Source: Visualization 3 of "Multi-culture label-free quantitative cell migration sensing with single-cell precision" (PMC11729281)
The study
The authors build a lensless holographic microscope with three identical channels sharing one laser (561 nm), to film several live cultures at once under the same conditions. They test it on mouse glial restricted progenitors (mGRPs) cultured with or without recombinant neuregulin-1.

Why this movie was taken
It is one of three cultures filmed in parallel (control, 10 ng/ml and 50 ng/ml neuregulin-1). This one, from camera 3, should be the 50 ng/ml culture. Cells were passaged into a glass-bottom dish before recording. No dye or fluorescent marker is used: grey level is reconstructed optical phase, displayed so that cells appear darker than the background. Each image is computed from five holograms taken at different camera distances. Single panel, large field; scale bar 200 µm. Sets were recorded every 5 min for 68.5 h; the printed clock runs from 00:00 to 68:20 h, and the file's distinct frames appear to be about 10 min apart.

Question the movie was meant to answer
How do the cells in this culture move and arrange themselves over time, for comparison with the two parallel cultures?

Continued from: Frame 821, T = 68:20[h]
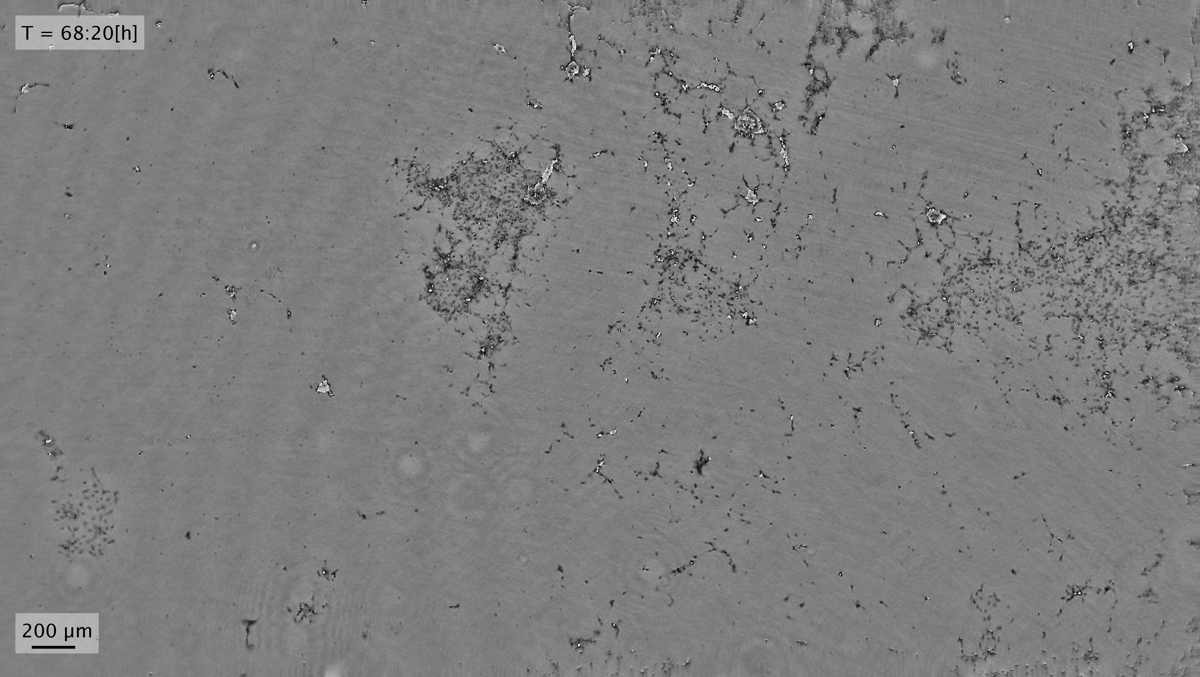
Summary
Glial restricted progenitors balance their grip on the substrate against cell-cell adhesion and actomyosin contraction. Grip favours flat, separate cells, whereas adhesion and contraction favour cords and thick masses; this mechanism is inferred, since no molecule is labelled. The cells began as an island, branching networks and scattered cells. By 03:50 many strands had loosened into separate bodies, although focus may explain much of the sharpening in the first 20 minutes. From about 10:10 the upper network contracted into thick bodies. By 28:00 three of these had joined into a curve, which rounded as its notch closed by about 37:20. The island spread modestly, from about 0.53 mm² at 1 h to 0.69 mm² near 33 h, then fell to about 0.59 mm² as gaps opened inside it. Flatter groups gathered and loosened repeatedly, and cords broke and re-formed between 45:00 and 54:30. Two bodies near the far field fused into an oval by 59:30. Thick masses ended branched or elongated rather than as stable spheres. Throughout, the main groups kept their places and the island-network gap stayed about half a millimetre wide: cells rearranged locally without invading open substrate together.

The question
The movie answers the question partly. It clearly shows the arrangement: patchy at 00:00, widely separated cells beside compact masses at 13:40 and 28:00, and more cords, branched masses and internal gaps at 49:50 and 68:20. Movement was mostly short-range: objects followed for 6 h had a median net displacement of about 17-20 µm, although debris and swapped identities in crowded groups make this only a scale, not a speed. Division remains unmeasured, and clumps may hide cells. The two parallel recordings go through the same order of events, from networks to separate bodies to cords, with overlapping 6 h displacements (medians about 15-16 and 19-22 µm). I therefore see no neuregulin-specific behaviour here. The doses rest on file matching, there is one field per culture, and starting densities differ, so a modest effect on speed is not excluded.

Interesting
1. The joined masses rounded over about nine hours (28:00 to 37:20), like a viscous, cohesive tissue. From about 30 h to 40 h the projected area stayed near 14,000 µm² while nested phase bands appeared inside, which fits a thickening core. In embryonic cell aggregates, contractility tunes both surface tension and viscosity (PMC3563668). I am confident of the shape change, moderately of the cause. Blocking cadherins or myosin II and measuring rounding time would test it.

2. Cells passed from early networks to dispersed bodies, then back towards cords and gaps (compare 00:00, 28:00 and 68:20). Resolved bodies rose from about 2,900 at 1 h to 3,700 near 33 h, then fell to about 3,000; both parallel cultures also rose and fell, peaking near 17 and 25 h. A shared cause, such as differentiation or depletion of medium or matrix, is more likely than dose. I am fairly sure of the trend, not of the cause: division, loss and clumping could all change the count. Refreshing medium or coating, with lineage and death markers, would separate these.

3. The small isolated colony spread by about a third in its first day, to about 0.1 mm², then stopped despite open space around it. Its cells spaced out at first and partly regathered at one edge by the end. Low density, a distinct cell state or a locally adhesive patch could explain this; coating strongly controls adhesion and migration in other glial restricted progenitors (PMC4789737). I am fairly sure of the confinement, unsure why. Seeding defined densities on uniform and patterned coatings, then staining for lineage and proliferation, would test it.

